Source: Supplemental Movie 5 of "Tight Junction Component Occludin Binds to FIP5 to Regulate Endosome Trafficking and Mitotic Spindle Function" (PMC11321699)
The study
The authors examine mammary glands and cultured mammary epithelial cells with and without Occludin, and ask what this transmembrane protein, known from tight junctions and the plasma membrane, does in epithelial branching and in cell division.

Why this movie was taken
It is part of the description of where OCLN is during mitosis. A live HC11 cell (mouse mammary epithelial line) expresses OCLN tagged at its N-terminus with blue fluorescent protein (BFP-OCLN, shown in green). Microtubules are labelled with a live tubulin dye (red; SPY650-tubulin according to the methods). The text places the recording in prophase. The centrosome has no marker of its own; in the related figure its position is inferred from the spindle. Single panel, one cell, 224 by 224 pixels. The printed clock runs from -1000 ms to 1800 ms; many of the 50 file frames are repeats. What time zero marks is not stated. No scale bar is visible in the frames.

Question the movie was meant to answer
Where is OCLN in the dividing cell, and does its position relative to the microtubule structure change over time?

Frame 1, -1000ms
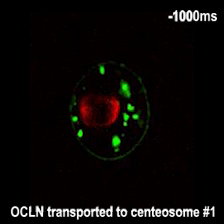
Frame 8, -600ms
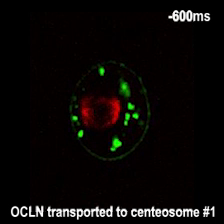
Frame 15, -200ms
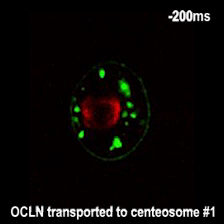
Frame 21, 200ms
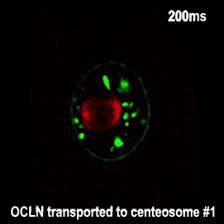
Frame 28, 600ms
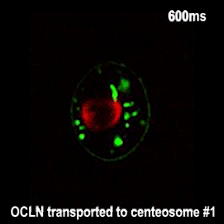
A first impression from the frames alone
One OCLN carrier switches from a slow creep to a fast, tip-first run as its image changes from compact to rod-like. Seen: the body edges inward for about 1 s. Between 0 and 200 ms it appears as a rod aimed at the crescent, and it advances tip-first until the tip overlaps the tubulin by 600 ms. The other bodies make no comparable run. Inference: the change of speed and shape together suggest a change of transport state, such as recruitment of more motors, release from a cortical tether, or a tubule drawn out along a microtubule. If the cell is 15-20 µm across, the run is near or above the upper range for dynein cargo, so elastic recoil, flow or tilting into focus are real alternatives. The question is what triggers the switch.

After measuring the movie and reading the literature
Occludin carrier sprints inward near known endosome speeds
In one cell preparing to divide, one Occludin-filled body creeps for a second, then looks longer and moves about 4 µm to the microtubule array at 6–9 µm per second, near the fast end of known endosome transport; its longer look is probably partly, but not provably only, more of it entering the imaged plane.

A cell entering mitosis gathers endosomes around its centrosomes. This movie shows one Occludin-positive carrier making part of that journey: one run, by one body, in one of two comparable movies. No test of its cause was possible: no drug, volume, motor marker or second event exists here.

The event is real in the pixels. The file holds 15 distinct images at 200 ms steps. For the first second the body edges inward by about 0.8 µm, little more than its neighbours wander. Between 0 and 200 ms it appears as a rod and moves, its centre covering 4.4 µm in 600 ms at 8.7, 6.9 and 6.2 µm/s before stopping against the tubulin. Eight other tracked bodies move at most 3.5 pixels net up to 1000 ms, against 27.7. Tubulin drift is about 2 pixels. Movie 6 shows no run.

Matching the movie to Figure 4D supplied a scale and showed that the movie is squeezed horizontally; corrected, the cell is round, about 18 µm across. The 'long axis' is a display effect.

The shape change is mixed evidence. From start to 600 ms, length and signal both grow 2.4-fold, signal having risen 35% before the run, so more of the carrier probably enters the optical section. Yet in the first run step length grows 1.77-fold and signal only 1.39-fold, width thins 11%, and the front outpaces the rear: some real stretching is likely enough to keep open. Tilting alone fails, since both ends travel; blur fails, since the rod stays 3 µm long once stopped.

The speed is high but near precedent. Early endosomes make inward, dynein-dependent bursts up to about 8 µm/s linked by rate changes or pauses, and their peak speeds survive strong dynein depletion, which weakens the 'more motors recruited' reading. One of our three steps exceeds 8 µm/s, partly because the image changes. Pause and run alternation is general, and RAB5 endosomes cluster at poles in prophase. Dynein is inferred from direction and precedent. By eye the tip halts about 1.5 µm short of the authors' centrosome dot, itself an expected position, so the movie shows arrival at tubulin, not at a marked centrosome.

The paper displays this very carrier, compact then rod-like, in Figure 4D, but says only that aggregates migrated toward the centrosome. Speed, creep and shape are not described in the passages read.

So the observation stands; the interpretation is partly supported. The motion changes state, but the trigger cannot be read from one plane and one event. What is left as new is a single example, in prophase and with this cargo, of known endosome behaviour.

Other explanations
1) Real stretching at the switch, a tubule drawn out along a microtubule (about 0.2; may coexist with the best reading). For: front outpaces rear in the first two steps; 11% thinning and falling signal per length in the first. Against: the rear moves at once, width recovers, total signal rises.
2) Elastic recoil, cortical release or flow (about 0.1). For: abrupt start, slowing. Against: neighbours do not move with it, so bulk flow is unlikely; recoil of the body or its own microtubule is not excluded.
3) Recruitment of extra motors as trigger (about 0.05). No marker; peak endosome speeds persisted after 50-fold dynein reduction elsewhere.
4) Wrong clock or scale making absolute speeds badly off (about 0.05). The run/creep ratio of roughly 10 survives uniform rescaling.
5) Pure tilt, drift, blur: rejected. Identity swap between 0 and 200 ms: unlikely, not excluded, as the gap is one image and the body could be replaced from another plane.

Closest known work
NEAREST: PMC3167862 (opened, passages): inward dynein-dependent early endosome runs in HeLaM and RPE cells, bursts up to about 8 µm/s linked by rate changes or pauses; most fast runs on essentially static microtubules. Same: inward stop-and-go at about this speed. Left as new: one OCLN carrier in prophase doing so, with a compact-to-rod image change at onset, which I did not find in the passages read.
PMC6163544 (opened, passages): RAB5 endosomes cluster at spindle poles in late G2/prophase. Same stage and destination; different cargo.
PMC12937800 (opened, passages): vesicles alternate runs and motor-driven pauses; not this case.
PMC13016606 (opened, passages): human dynein puncta average 1.2 µm/s, near the creep, well below the run.
PMC7889693 (opened, passages): dynein moves EGF/APPL1 endosomes to the perinuclear region.
PMC4021352 (opened; abstract only returned in full): motors shape carriers; dynein depletion causes tubulation.
PMC6890460 (abstract only): OCLN at neural progenitor centrosomes.
PMC11321699: source, opened.

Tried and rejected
Repeated frames as a false jump. Whole-cell drift. Motion blur (rod persists after the stop). Saturation as the source of length growth (length grows at thresholds 60, 90 and 140). Tilt alone (both ends translate). Slow creep as a distinct directed state: inward at every step, but 4.3 px is only slightly above the 1–3.5 px wandering of other bodies and coincides with rising signal, so it is weak. My first statement that width does not thin was too strong and is withdrawn: it thins 11% from 0 to 200 ms. Cell-outline segmentation for drift failed and was not used.

